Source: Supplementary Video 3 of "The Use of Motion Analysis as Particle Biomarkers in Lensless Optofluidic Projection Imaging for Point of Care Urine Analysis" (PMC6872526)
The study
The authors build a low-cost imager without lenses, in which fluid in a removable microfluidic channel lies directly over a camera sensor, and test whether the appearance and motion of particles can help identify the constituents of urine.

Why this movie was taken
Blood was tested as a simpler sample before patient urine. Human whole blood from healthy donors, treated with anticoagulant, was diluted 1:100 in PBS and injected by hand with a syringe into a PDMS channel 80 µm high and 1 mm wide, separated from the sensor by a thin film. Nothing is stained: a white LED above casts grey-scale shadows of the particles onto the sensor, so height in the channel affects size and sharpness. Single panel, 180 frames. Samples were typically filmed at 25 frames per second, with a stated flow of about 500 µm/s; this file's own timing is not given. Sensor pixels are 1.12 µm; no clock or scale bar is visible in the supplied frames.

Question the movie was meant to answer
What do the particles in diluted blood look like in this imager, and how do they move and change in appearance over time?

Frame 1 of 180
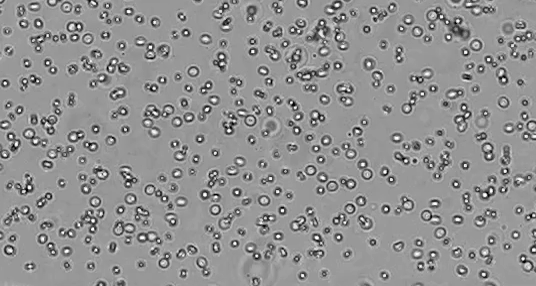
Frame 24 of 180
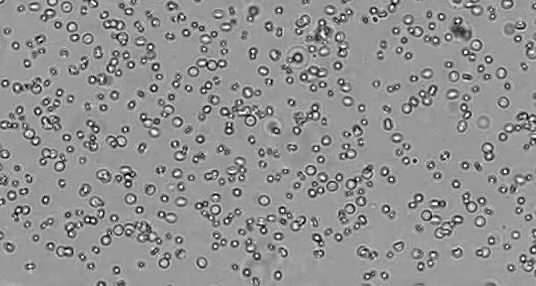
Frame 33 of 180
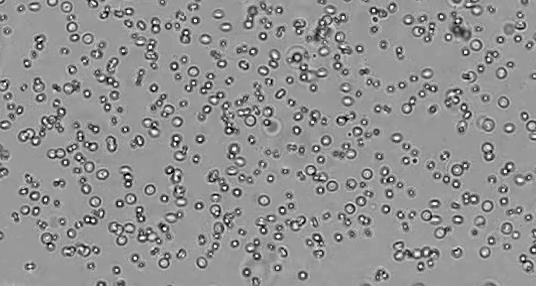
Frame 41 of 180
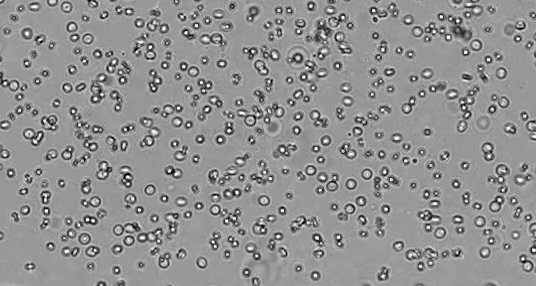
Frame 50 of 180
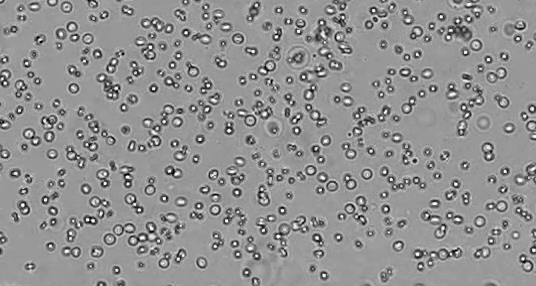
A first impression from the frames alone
Compact and ring shadows may be two shape classes that do not interconvert. Seen: the half turns that could be followed are in rings or ovals, which narrow and then return to rings. Compact, bright-centred cells that can be followed generally stay compact apart from overlaps, and no lasting change from ring to compact was identified. Both classes occur among fast, slow and attached cells. Known: a disc changes its projection when it turns but a sphere does not, and red cells in protein-free saline near surfaces can become echinocytes and then spheres. Inference: the classes may be discocytes and rounded cells. Height alone would be expected to give cells in the fast middle intermediate looks.

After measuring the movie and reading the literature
Some small red cells flip, not just rings
Diluted blood casts a small and a large kind of red cell shadow, we found no unobstructed cell that lastingly changed from large to small, and at least some of the small cells flip, so they are not all round balls.

The untested parts come first: no ordinary microscopy, height measurement, fresh blood or albumin control exists for this movie, so cell identity and cause are inferred. None of the three other movies is a second blood sample.

Diluted blood here casts wide rings and small, bright-centred spots. The first reader proposed two shape classes that do not interconvert, probably discs and rounded cells.

Two size classes are there. Attached cells have dark-ring radii of 2.67 and 4.24 pixels (n=336), and moving tracks split similarly at each of four speeds. They are not sharply separate: 7-11% of tracks lie between, and in the fastest group seven intermediates match eight rings. Height alone should merge the classes in the fast middle; modes of 2.75 and 4.99 pixels argue against that, but on few rings. Height does act within classes: rings enlarge and compact centres dim with speed.

No unobstructed lasting change from ring to compact was found. Of 945 tracks, 171 were not cleanly in one class and 43 were strongly mixed. Those 43 and one other were inspected: most were tilting ovals, overlaps or identity swaps, some unreadable. The best candidate was a ring crossing an attached oval, which was still there afterwards.

The interpretation needs narrowing. A sphere should look the same from every side, but 12 of 41 isolated compact tracks went dark or rod-like and recovered, one of them twice; about eight are clear by eye (also). Three of 14 ring tracks passed the same test, and ring-rod-ring turns were the visible control. Twenty-nine compact tracks and all 16 of the smallest, dimmest did not flip, often within short views, so spheres may exist among them. At least some compact cells, not all, are non-spherical; what the dark phase is remains inference.

The likeliest identity is wide discs plus smaller altered red cells. The blood was remaining transfusion-medicine blood kept at 4 C, and stored blood contains a discrete small population (PMC8906515; PMC5989133). Against this, storage time is not stated, and the compact share, 56-87%, well exceeds the published 24% mean. Saline could act instead.

The source paper partly covers this: its blood panel contrasts a flipping ring with a compact particle that does not flip, called 'other particles'. All seven figures were viewed; none counts the classes or shows compact flips.

Verdict: a mostly ordinary two-class observation, a new case of known red cell heterogeneity. What is left as new is modest: in this one movie, flipping is not confined to ring cells.

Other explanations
1) Height alone sets the look (about 15%). For: the paper says farther cells look larger; from slow to fast, ring radius rises 4.25 to 4.88 px and compact core dims 89 to 64. Against: near top speed, where the two heights of equal speed converge, modes remain 2.75 and 4.99 px. Weak point: only 8 fast rings and 7 intermediates, and v/vmax 0.9 still spans about 25 um of depth (inference). No direct height measurement was made.
2) PBS or wall-induced rounding of otherwise normal cells instead of cold storage (about 20%): same appearance, cannot be separated here; no conversion seen in the movie.
3) Compact class = spheres only (about 5%). Against: 12 of 41 tracks flip. Spheres may make up some of the 29 not seen to flip.
4) Compact = white cells, platelets or debris (about 3%): too many and wrong size (established counts, inference); the smallest dim objects may include some platelets.
5) Artefact (about 7%): the two modes are in the raw median, so not from tracking; a moving cell passing at another height can fake a compact look (k379) and could fake some flips, though flip sites with static shadows were excluded and most strips show blank surroundings.

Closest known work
Nearest opened: PMC8906515 (passages): stored red cells split into a discrete small population (type III echinocytes, spheroechinocytes, spherocytes; 50.1 vs 73.7 um2) by flow imaging, with known storage time. PMC5989133 (passages): bimodal projected area at day 42 in a microfluidic chamber, 49-51% area loss. PMC6872526 (source, passages): the same two looks, one flipping and one not. PMC5048416 and PMC9950070 were seen only as abstract openings. What is left as new: two shadow sizes kept at all flow speeds in a lensless imager, and flips in 12 of 41 compact tracks, against the source's division. Searches in checks found no lensless study of this.

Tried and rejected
Checks failed in feature extraction, and a cumulative flow factor diverged; replaced by a local per-frame factor. Detection stopped at frame 173 of 180. Aspect ratio went against the first reader too: >1.25 in 13-22% of isolated slow compact frames and 2% of ring frames, but it is insensitive to rings and catches neighbours, so not used to compare classes. k379 looked like a true ring-to-compact change and proved to be an overlap. k837 and k591 were enlarged: k837 is a borderline oval (radius 3-4.25 px) with overlaps, k591 a ring tilting before a crowded stretch. A test of which wall each class occupies was not run.

